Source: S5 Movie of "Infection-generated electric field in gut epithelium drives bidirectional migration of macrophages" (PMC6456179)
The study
The authors measure electric fields in the gut lining of mice infected with Salmonella, and test in culture how primary mouse macrophages behave in an applied field of similar size, and whether charge at the cell surface matters.

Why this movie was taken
It is part of the surface-charge tests, with medium pH as the variable. The cells are uninfected bone marrow-derived macrophages from C57BL/6 mice, on tissue culture plastic. Top panel: medium at pH 5.8 (MES buffer, 60 min beforehand and throughout filming). Bottom panel: parallel control at pH 7.4 (HEPES buffer). Phase contrast, no fluorescent marker. A field of 4 V/cm is applied to both; the band between the panels marks its orientation, with cathode (−) at left, anode (+) at right and the dashed arrow pointing from + to −. One frame every 5 min, 37 frames, clock 00:00:00 to 03:00:00 (h:min:s). Scale bar 100 µm.

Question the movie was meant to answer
How do macrophages move and what shape do they take in an electric field, and does this differ between pH 5.8 and pH 7.4?

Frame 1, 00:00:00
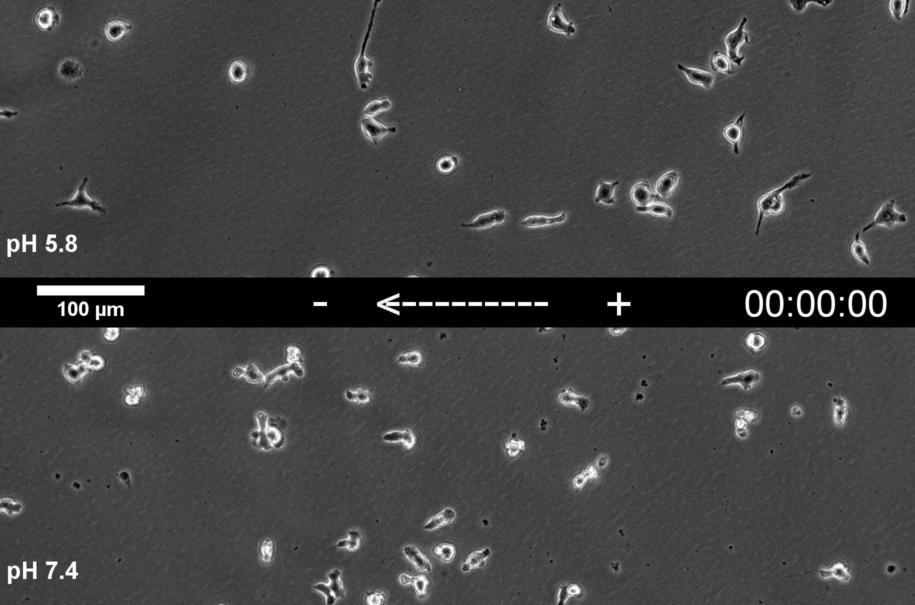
These primary macrophages crawl by pushing out actin-driven protrusions, gripping the plastic through integrins and pulling up the rear with myosin. Without a cue they choose their front more or less at random. In an applied field, many cell types bias that choice, a response called galvanotaxis. One proposed route is that the field drags charged membrane glycoproteins, directly or by fluid flow along the surface, until they gather on one side and polarise signalling. Sialic acids and other acidic groups make the cell surface net negative. With a pKa near 2.6 (PMC4393008), sialic acids should stay ionised at pH 5.8, so acid probably weakens the net charge mainly by protonating weaker groups, such as histidines. The comparison asks whether that charge guides the cells. Acid can also alter cytosolic pH, ion channels and adhesion, so a difference would not by itself prove a charge mechanism.

At the start, neither population shares an axis along the field. The acid-treated macrophages are a mix of round cells and spindle or stellate ones, some with thin processes, one over 50 µm long. The pH 7.4 cells are mostly compact and lobed, with bright, thick bodies, several touching in small clusters. The hour of acid pretreatment probably contributes to this contrast, though one frame cannot exclude variation between the dishes, nor show who is moving.

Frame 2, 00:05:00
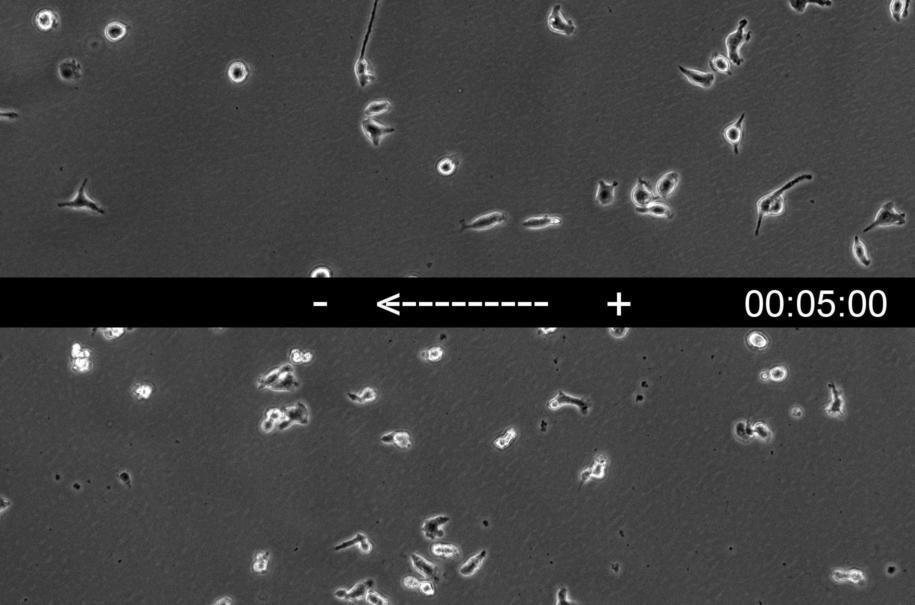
The pH 7.4 macrophages are rebuilding their actin cortex within minutes, while the acid-treated cells nearly stand still. In the control, a cluster toward the cathode end pulls in its spread edge and becomes a compact, blebby mass. Two neighbouring clusters do the reverse, one spreading a flat lobe on its anode-facing side. That suggests fast cycles of actin-driven protrusion and myosin contraction. Several cells shift 10–20 µm while specks on the plastic stay put, so flow or stage drift is unlikely to explain it. More of the shifts seem to point toward the anode, but others differ, so five minutes does not establish guidance.

At pH 5.8, the long process and the stellate arms persist and only a few cells reshape their edges. Human macrophages on glass likewise stopped progressive crawling below pH 6.0 while some still changed shape (PMC1262719). Slower actin turnover, altered adhesion or cytosolic acidification could each cause such stillness, and each would confound a pure charge explanation.

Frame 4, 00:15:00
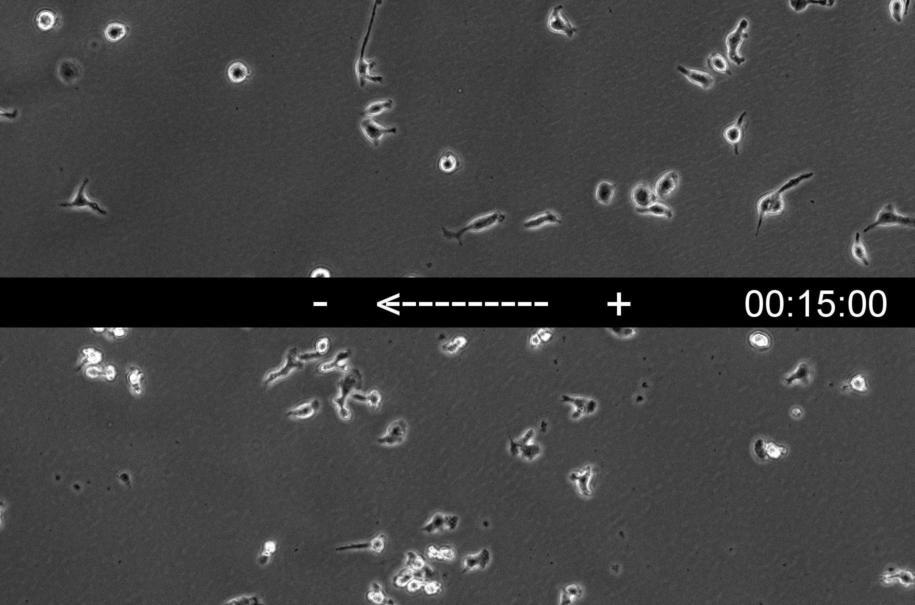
The pH 7.4 macrophages are now both reshaping and travelling, and an anode bias is becoming clearer. Several cells toward the anode end advance that way, one by more than a body length, while others stay put or drift back, so guidance is partial at best. One cell's rounded body moves anodeward as its process comes to lie along the field axis behind it, consistent with a gripping rear that has yet to release. Near the cathode end, two compact clusters spread, then resolve into elongated cells pointing in different directions, so their contacts are loose and shape alone does not yet report the field.

At pH 5.8 most bodies stay in place, but one spindle cell steadily extends a forked process cathodeward, and the long-process cell puts out small anode-facing feet. Actin assembly is therefore not blocked, which softens my earlier emphasis on slow turnover. Poor adhesion turnover or rear retraction may limit translocation instead. These few protrusions share no direction.

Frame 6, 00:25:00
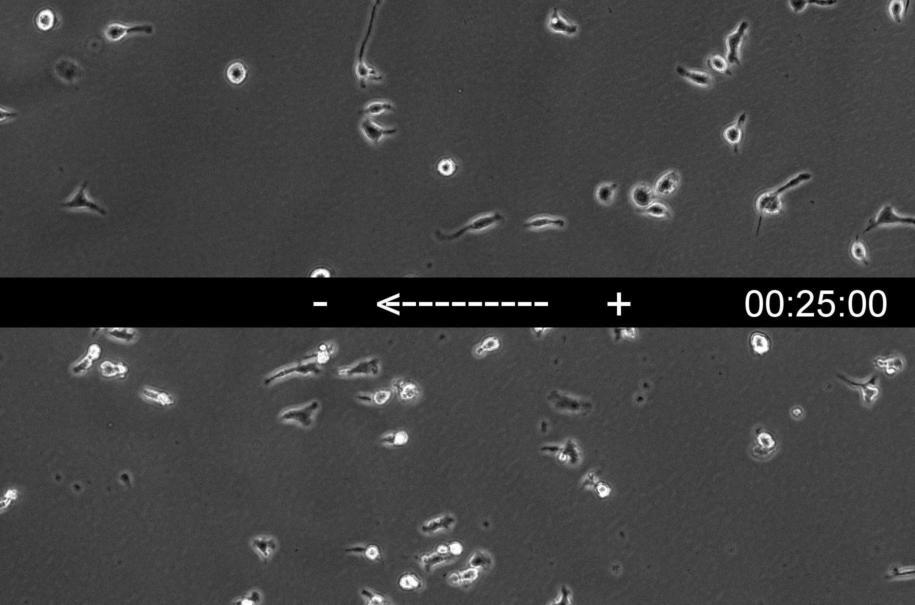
The pH 7.4 macrophages are now lining up front to back along the field: several carry a bright, thick body on the anode side and a thin, flat tail toward the cathode. Two cells near the anode end advance by a body length or more, one trailing a tail, and others in mid-field also progress. That arrangement fits adhesion and protrusion at an anode-facing front while myosin hauls in the rear. The earlier cell with the stuck tail has shortened it, but its body has not advanced, so rear release alone does not produce travel. Other cells merely flatten in place, so the bias remains incomplete.

At pH 5.8, a round cell near the cathode end buds, then extends a long anode-facing process within ten minutes, while its body barely moves. The forked cathodeward process merges into a single arm. These cells can thus polarise and protrude, but not along a shared direction, and protrusion is probably uncoupled from body translocation.

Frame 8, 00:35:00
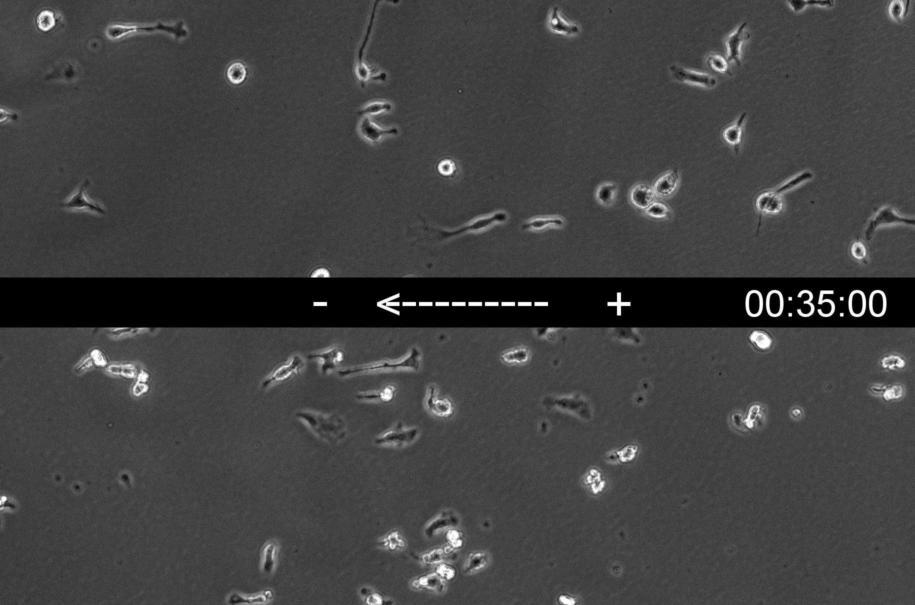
The pH 7.4 macrophages are completing separate steps of the crawl cycle, mostly toward the anode. One lays down a broad anode-facing lamella while its rear end stays put, so it stretches into a long wedge. This is protrusion running ahead of rear release. Near the anode end, another cell loses its cathode-side tail as it shifts anodeward, consistent with myosin hauling in the rear. In mid-field, one macrophage touches a neighbour, then pulls away anodeward by more than a body length overall, while the neighbour stays. Two other cells drift cathodeward and one flattens in place, so the field biases movement without dictating it.

At pH 5.8, the cell near the cathode end lengthens its anode-facing process steadily and spreads a foot at the tip, yet its body barely moves. The spindle cell's cathodeward arm lengthens and splays into fine branches. Opposite protrusions and still bodies strengthen the idea that acid leaves protrusion working but uncoupled from traction or rear retraction. Phase contrast reports neither adhesion nor charge, so a contribution from charge loss stays open.

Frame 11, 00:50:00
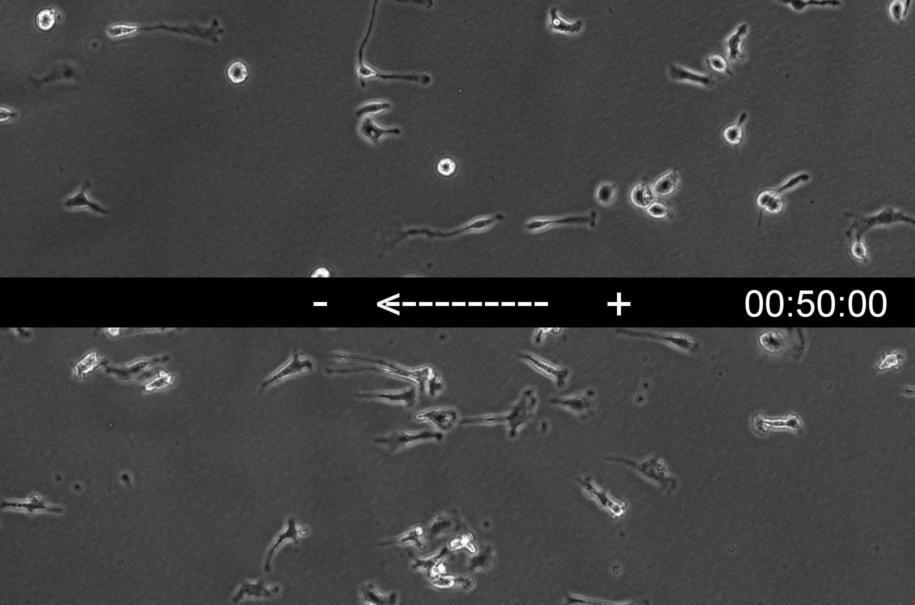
The pH 7.4 macrophages are switching from compact, blebby bodies to polarised crawling, and many now share an axis: a broad anode-facing lamella with a thin tail toward the cathode. One mid-field cell spreads, lays down a front, then advances about two body lengths, drawing out a long tail. A nearby flat cell forms a fan and trailing tail, then shortens as its rear comes forward, consistent with myosin-driven contraction and adhesion release. The field probably stabilises the anode-side front, since successive protrusions build there. The crowded cluster makes little net progress and a few isolated cells lie obliquely, so guidance remains incomplete.

At pH 5.8, bodies still hardly move, but three cells steadily lengthen anode-facing processes. My view that acid-treated protrusions share no direction therefore needs softening: some directional sensing may survive. The spindle cell's arm still grows cathodeward, however, and many cells stay round or unchanged. The clearest deficit is turning protrusion into travel, perhaps through weak traction or poor rear release.

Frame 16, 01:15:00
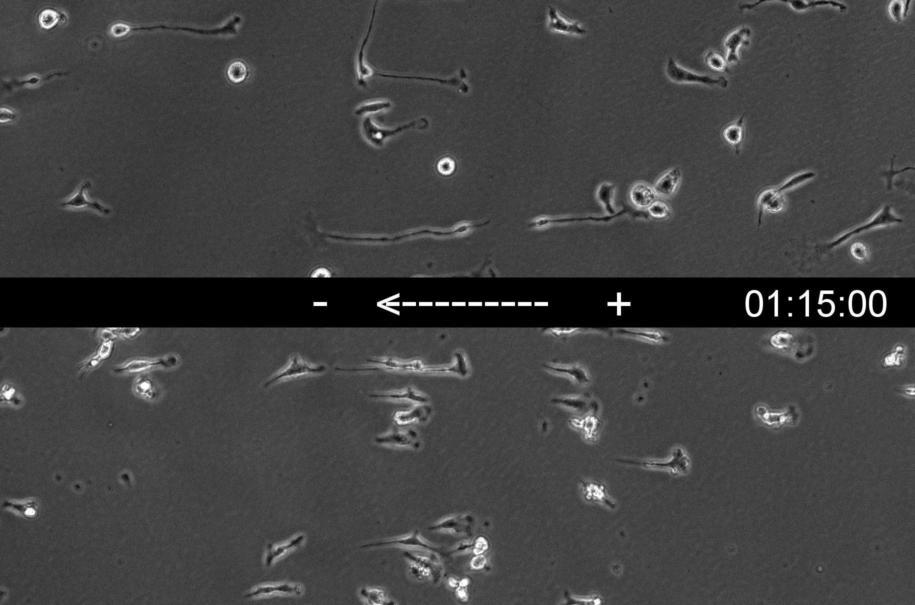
The pH 7.4 macrophages alternate between protruding and contracting, so their axes align with the field faster than their bodies advance. One mid-field cell retracts its long cathode-side tail within five minutes and rounds up anodeward, then stays blebby without rebuilding a lasting front. The nearby fan-shaped cell narrows along the field, then spreads a new anode-facing lamella ahead of a thin tail, so its polarity survives remodelling. An oblique cell stretches, then collapses almost in place, probably because myosin contraction outpaced adhesion at both ends.

At pH 5.8, three cells lengthen anode-facing processes while their bodies stay anchored. Others do the opposite. The spindle cell's cathodeward arm extends and straightens, and its body begins to slide cathodeward. A flat, once rounded cell near the cathode end slides its body about 35 µm the same way, over a tail whose tip stays put, and a stellate cell near the anode end throws a branched front about 60 µm cathodeward. The straighter arm suggests tension between gripping ends, making weak traction a less likely general explanation; the held tail makes slow rear release more plausible. Acid therefore permits polarity along the field and some travel, but not one agreed direction.

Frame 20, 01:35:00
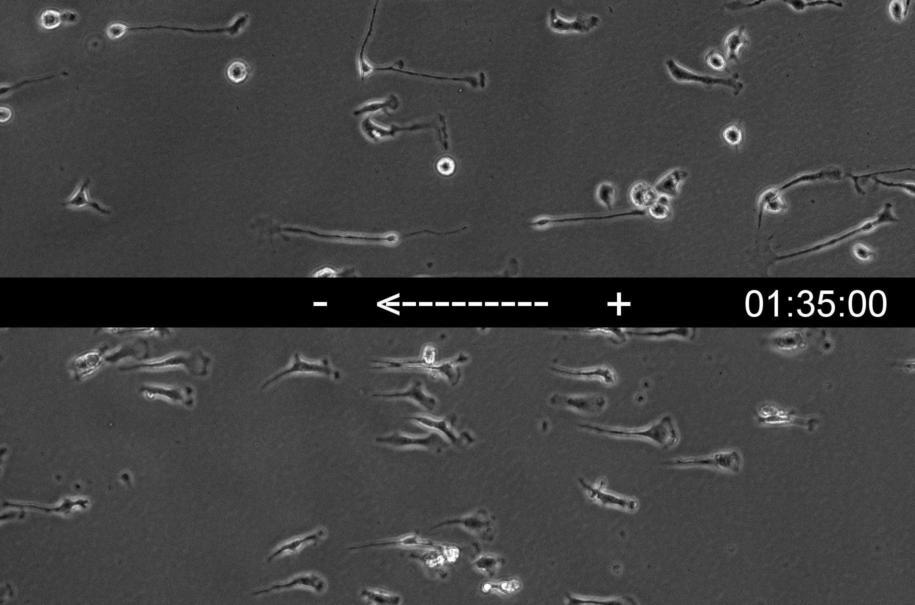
The pH 7.4 macrophages re-enter the crawl cycle with their anode-facing polarity intact. A blebby mid-field cell flattens within five minutes, then spreads a broad anode-side fan ahead of a thin tail and advances, so rounding up looks like a pause in which the field still biases where actin rebuilds the front. The nearby fan-shaped cell brings front and tail tip anodeward together, evidence that protrusion and rear release are now balanced. A cell at the cathode end stretches anodeward, while another blebby cell elongates obliquely and barely advances.

At pH 5.8, the spindle cell is truly travelling: its body covers about 65 µm cathodeward in 20 min and its splayed tip about 50 µm. Its anode-side tail tip gives up only about 20 µm, so the thin tail stretches to more than twice its length. The flat cell near the cathode end slides out of view the same way, its tail tip still held. Acid therefore does not abolish translocation, as my earliest notes implied, though rear detachment seems slow. A cell near the anode end also lengthens cathodeward and its body starts to follow, whereas several others extend anode-facing processes from nearly fixed bodies. Their axes increasingly follow the field but disagree on which end leads.

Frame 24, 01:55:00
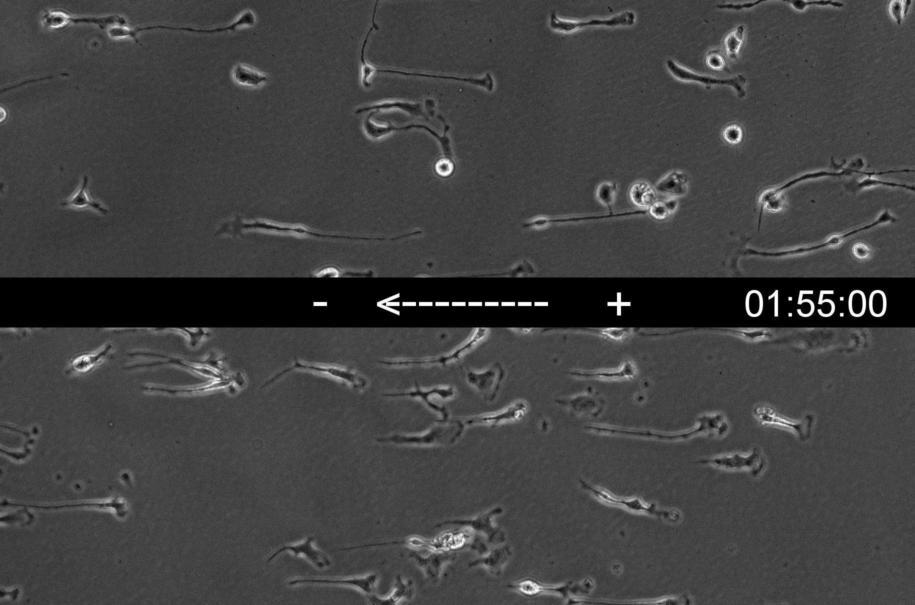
The pH 7.4 macrophages keep passing through contraction without losing their anode-facing polarity. A cell near the anode end rounds into a blebby mass, then spreads a new lamella anodeward; a mid-field cell crosses its neighbour and pulls free, front and rear advancing together while the neighbour's tail holds. Contact therefore does not stop the response. The broad fan-shaped cell stretches instead, its front moving far more than its tail, so protrusion again outruns rear release.

At pH 5.8, the spindle cell's body slides cathodeward faster than either end, and its anode-side tail tip is now clearly following. Slow rear release, which I favoured, is thus not absolute. A second cell near the anode end shifts its body cathodeward while its anode-side foot stays gripped. Others lengthen anodeward from fixed bodies, and one kinked process pulls straight, suggesting adhesions that bear tension. Acid leaves alignment intact, but front choice divided and travel rare. Low pH can strengthen integrin binding (PMC11006768), which would hold rears and bodies; charge loss could contribute to either defect.

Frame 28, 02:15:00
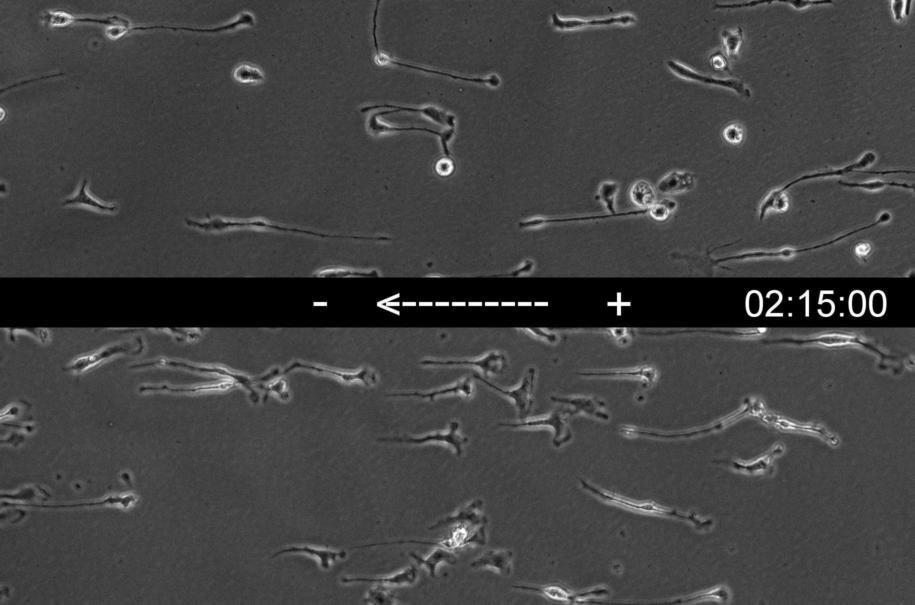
The pH 7.4 macrophages show that protrusion and rear release run on different clocks. One long mid-field cell advances its front steadily for 15 minutes over a nearly fixed tail, then pulls most of its net tail shift into the last five, its rear tip rounding up and bright. Tension probably built until the rear adhesions failed. A nearby cell spreads a fan, contracts, then spreads another further anodeward; an oblique cell lengthens anodeward with its tail still held.

At pH 5.8, the spindle cell now moves cathodeward as a unit, its front, body and tail advancing similar distances. This corrects my idea that rear release is generally slow in acid: some cells complete the full cycle. Another near the anode end spreads a branched cathode-side front while its body slides that way and its anode-side foot shrinks to a knob but holds. The right-angled cell's body is drawn toward the line between its two anchored arms, so these processes bear tension. Just beside it, a smaller cell slides its body about 30 µm anodeward behind a broad front, its cathode-side tail nearly fixed, so the few travellers now go both ways. Most other bodies barely move.

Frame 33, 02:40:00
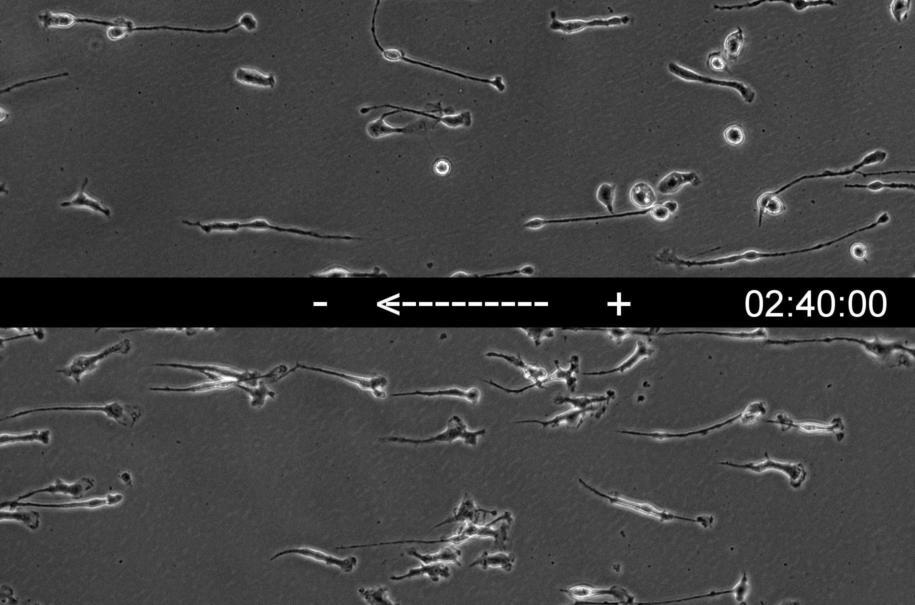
The pH 7.4 macrophages still re-form anode-facing fronts, but whether a cycle gains ground depends on its rear. One cell entering from the cathode side carries a broad lamella steadily anodeward, its front covering roughly a cell length. A neighbour with a long tail rounds its front into a bright knob within five minutes, then recoils cathodeward before respreading. Contraction probably found the rear adhesions stronger than those at the front, so rounding up is not merely a pause, as I suggested. A third cell collapses and respreads its front twice over a nearly fixed tail, gaining little.

At pH 5.8, the cathode-moving spindle cell draws in its tail while front and body stall: here rear release works and protrusion limits travel. Near the anode end, another cell's body slides about 35 µm cathodeward behind a branched front, its anode-side knob still holding. Two others go the opposite way: the small cell beside the right-angled one and a mid-field cell each slide their bodies about 25 µm toward their anode-side ends. A formerly rounded cell elongates with an anode-facing foot, and a process touching a round neighbour withdraws within five minutes, so contraction survives acid. Front choice remains divided, among travellers as well as protrusions.

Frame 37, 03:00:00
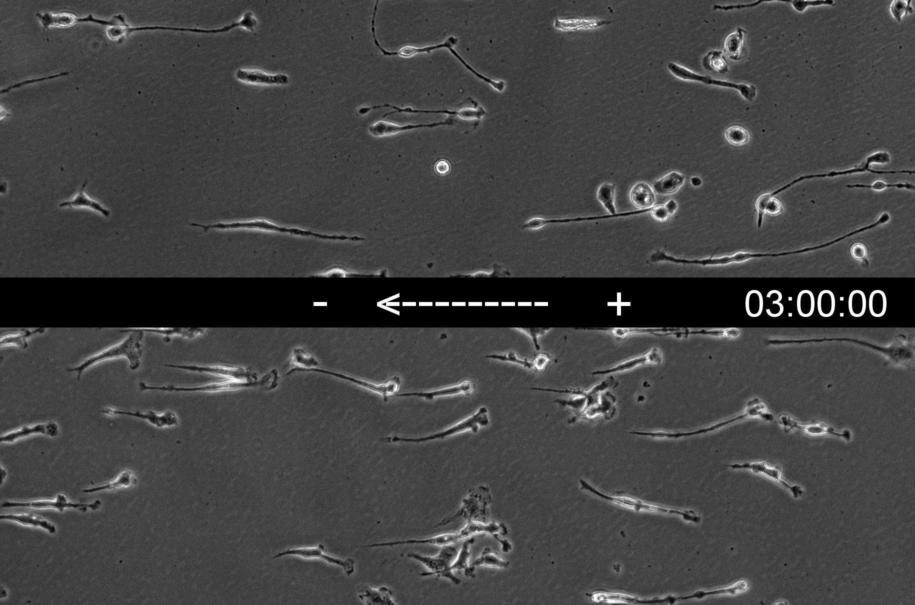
The pH 7.4 macrophages finish with anode-facing polarity dominant but travel still limited by adhesion. In the cell that entered from the cathode side, the front gains only about 35 µm while the long tail draws in by about 85 µm, completing rear release. An oblique cell instead pulls back its front over a fixed tail, so contraction probably went to the weaker end.

At pH 5.8, acid leaves contractile and protrusive machinery working, yet net travel in these minutes is small. One cell withdraws its anode-facing process within five minutes and becomes compact and bright. Another retracts from its anode-side foot, apparently leaving a fragment gripping the plastic. The right-angled cell grows a foot along its anodeward process, kinking it, and its body slides that way; the small cell beside it also edges anodeward. The spindle cell's cathode tip thins to a spike and slips back by less than 10 µm, while its anode end re-extends slightly. Its front has faded, but the cell has not reversed.

Overall, alignment survives acid, whereas a shared front does not: bodies have moved toward both poles. That fits a surface-charge role, but altered adhesion or cytosolic pH remains untested here.

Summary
Macrophages crawl by coupling an actin-driven front to adhesion, myosin contraction and rear release. At pH 7.4, mostly compact, blebby cells reshaped within 5 min. By 00:25 several had a thick anode-side body and a thin cathode-side tail, and by 00:50 many spread anode-facing lamellae. From 01:15 to 03:00 they cycled through stretching, contraction and renewed protrusion, usually toward the anode. Some cells recoiled when the rear held better than the front, so guidance was strong but net travel uneven.

At pH 5.8, cells responded more slowly. By 01:15 several had extended processes about 100 µm long, roughly along the field, while their bodies stayed nearly fixed and others remained round. Most long processes pointed anodeward, yet the longest journeys went the other way. One spindle cell moved its body a little over 200 µm cathodeward, about 150 µm of it between 01:15 and 01:55, then stalled by about 02:15. A cell near the anode end moved roughly 140 µm cathodeward, and a flat cell slid out of view past the cathode end by about 01:35. A few others slid 40–80 µm anodeward late on. Acid therefore left protrusion, contraction and alignment working in many cells, but made travel uncommon and front choice inconsistent.

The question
The movie answers partly. The difference is clear: at pH 7.4 most macrophages become elongated, with a broad anode-side front and a cathode-side tail, and many advance anodeward (00:25, 01:15, 01:55, 03:00). At pH 5.8 many become thinner and longer along the field, but few bodies travel, some cells stay round, and the travellers split: at least three go cathodeward (01:00 to 03:00) and a few anodeward (after 01:55).

The cause is not settled. In the same study's companion film, neuraminidase-treated cells, which lose sialic acid, also mostly stay in place, and only a few elongate. Charge loss could therefore contribute to poor travel as well as divided fronts. But sialic acids should remain ionised at pH 5.8 (PMC4393008), and acid has other effects: human macrophages lost progressive motility below pH 6.0 (PMC1262719), and low pH can strengthen integrin binding (PMC11006768). Surface charge was not measured here, the two buffers differ, and without a no-field panel some elongation could be ordinary spreading.

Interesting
1. Alignment and front choice separate in acid: neighbouring cells share an axis but extend opposite ways by 01:55, and bodies later move toward both poles. Different mechanisms may set axis and polarity. I am fairly confident of the pattern, less of the cause. Reversing the field while imaging F-actin and PI3K reporters, in acid and after neuraminidase at pH 7.4, would test whether charge loss alone reproduces it.

2. The acid-treated spindle cell's body slides along its process faster than either end (01:15 to 01:55), at nearly 4 µm/min. This resembles nuclear translocation in migrating neurons, so the nucleus may be pulled separately. The sliding is clear; a nuclear motor is a guess. Nuclear and microtubule labels, with dynein or myosin II inhibition, would distinguish pulling from pushing.

3. Control cells often rebuild an anode-facing front after collapsing into blebs (01:15 to 01:35, 01:55). They may retain internal polarity or simply re-read the field. I am confident of the recurrence. Switching the field off or reversing it during the rounded phase would separate memory from fresh sensing.

